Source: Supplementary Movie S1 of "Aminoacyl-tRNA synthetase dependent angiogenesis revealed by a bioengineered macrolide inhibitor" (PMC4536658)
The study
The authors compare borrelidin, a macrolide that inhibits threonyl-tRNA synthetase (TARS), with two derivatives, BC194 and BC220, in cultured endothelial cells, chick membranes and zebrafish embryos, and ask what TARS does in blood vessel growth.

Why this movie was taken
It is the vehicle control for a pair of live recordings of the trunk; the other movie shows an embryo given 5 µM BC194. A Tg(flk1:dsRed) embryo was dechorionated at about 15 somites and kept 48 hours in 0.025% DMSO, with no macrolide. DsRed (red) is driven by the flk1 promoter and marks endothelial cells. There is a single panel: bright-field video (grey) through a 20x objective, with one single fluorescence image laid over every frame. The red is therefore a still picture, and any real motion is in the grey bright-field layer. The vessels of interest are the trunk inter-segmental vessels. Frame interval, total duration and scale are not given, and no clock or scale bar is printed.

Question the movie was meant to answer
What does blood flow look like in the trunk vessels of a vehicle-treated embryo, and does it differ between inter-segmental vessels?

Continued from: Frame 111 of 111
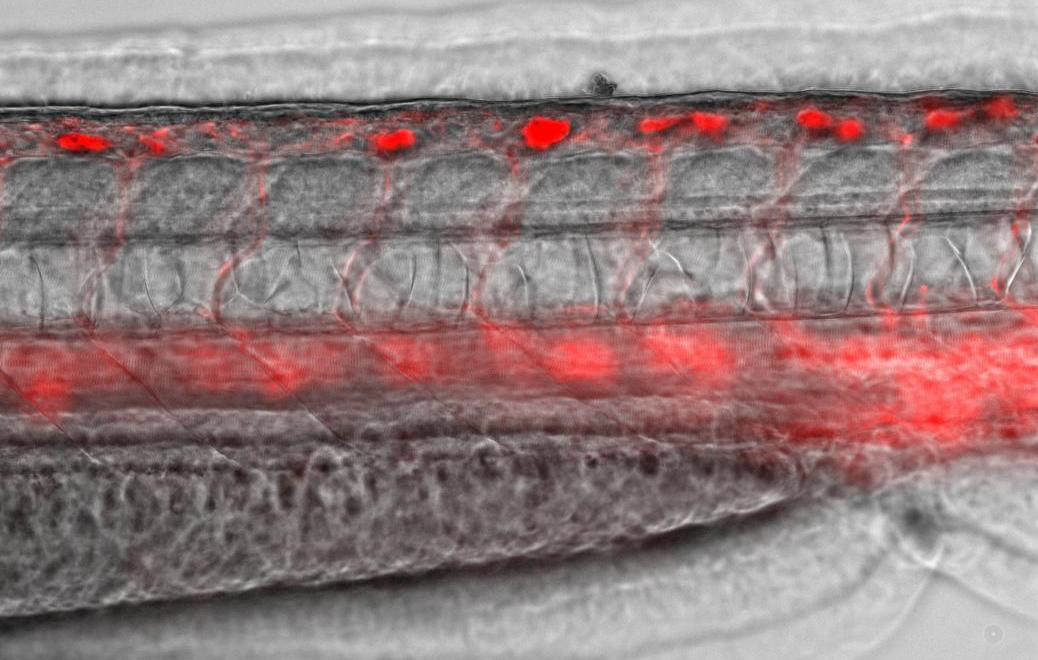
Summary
This DMSO embryo runs a closed trunk circulation, and nearly every part of it can be followed. The aorta carries blood tailward in pulses lasting about 4.9 frames, some 22 beats over frames 1–111. Its cells blur when fast and break into coarse mottling for one or two frames per beat as they slow. The posterior cardinal vein carries blood headward, probably with a weaker pulse, although that match is faint. Between them, all eight inter-segmental vessels in view carry red cells, though the fourth only rarely. The network held its form, with no sprouting or regression visible in bright field; the still DsRed image cannot report remodelling. Real times are unknown. If the heart beat at about 162 per minute, as in untreated 2-day embryos [PMC10721208], the film would cover roughly 8 seconds.

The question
Answered for direction and relative traffic, in one embryo. Counting from the head end, cells climb in the second, fifth and seventh vessels, and the rare cells of the fourth climb too. They descend in the first, sixth and eighth, and probably in the third. Climbing vessels behave as arterial and descending ones as venous, so neighbours do differ. Here the two alternate except for the fourth and fifth, much as venous segments are usually flanked by arterial ones [PMC6294260]. The anastomosis agrees: cells run from the fifth and seventh vessels toward the sixth, and from the seventh toward the eighth.

Traffic also differs. The fifth, sixth and seventh carry dense columns. The second carries single cells, often one per beat. The first and eighth carry slow separate cells, about a tenth of the notochord's height per frame, and both are empty of red cells around frames 40–49. Left and right vessels overlap in side view, so a track may belong to either side, and vessel identity rests on flow alone. In the BC194 movie, moving contents stand out in only one or two inter-segmental vessels near the tail, but focus and position differ, so this is not a measured drug effect.

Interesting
First, the fourth vessel has a continuous DsRed wall but almost no red cells. A cell sat in its mouth at frames 46–49 before a cell crossed the notochord at frames 49–50. A narrow lumen or a root that skims plasma could cause this. Confidence is moderate for the sparse traffic and low for the cause. Microangiography with gata1-labelled red cells would decide.

Second, dark episodes in the anastomosis between the fifth and sixth vessels recur about every 12 frames, roughly two and a half heartbeats. They are therefore not one delivery per beat; cells may bunch at the junctions. Confidence is low, since this is one position in one short film. A longer recording at a known frame rate would test it.

Third, a short DsRed-positive spur rises beside the base of the seventh vessel, and no blood cells are seen moving in it. The seventh vessel carries blood dorsally, so the spur has evidently not turned it into a vein. Secondary sprouts from the vein either remodel an inter-segmental vessel into a vein or contribute to lymphatics [PMC6737902], so this could be a lymphatic-fated sprout, or a vessel of the opposite side. Confidence is low. Confocal stacks over time, with arterial (flt1) and venous (flt4) reporters, would decide.

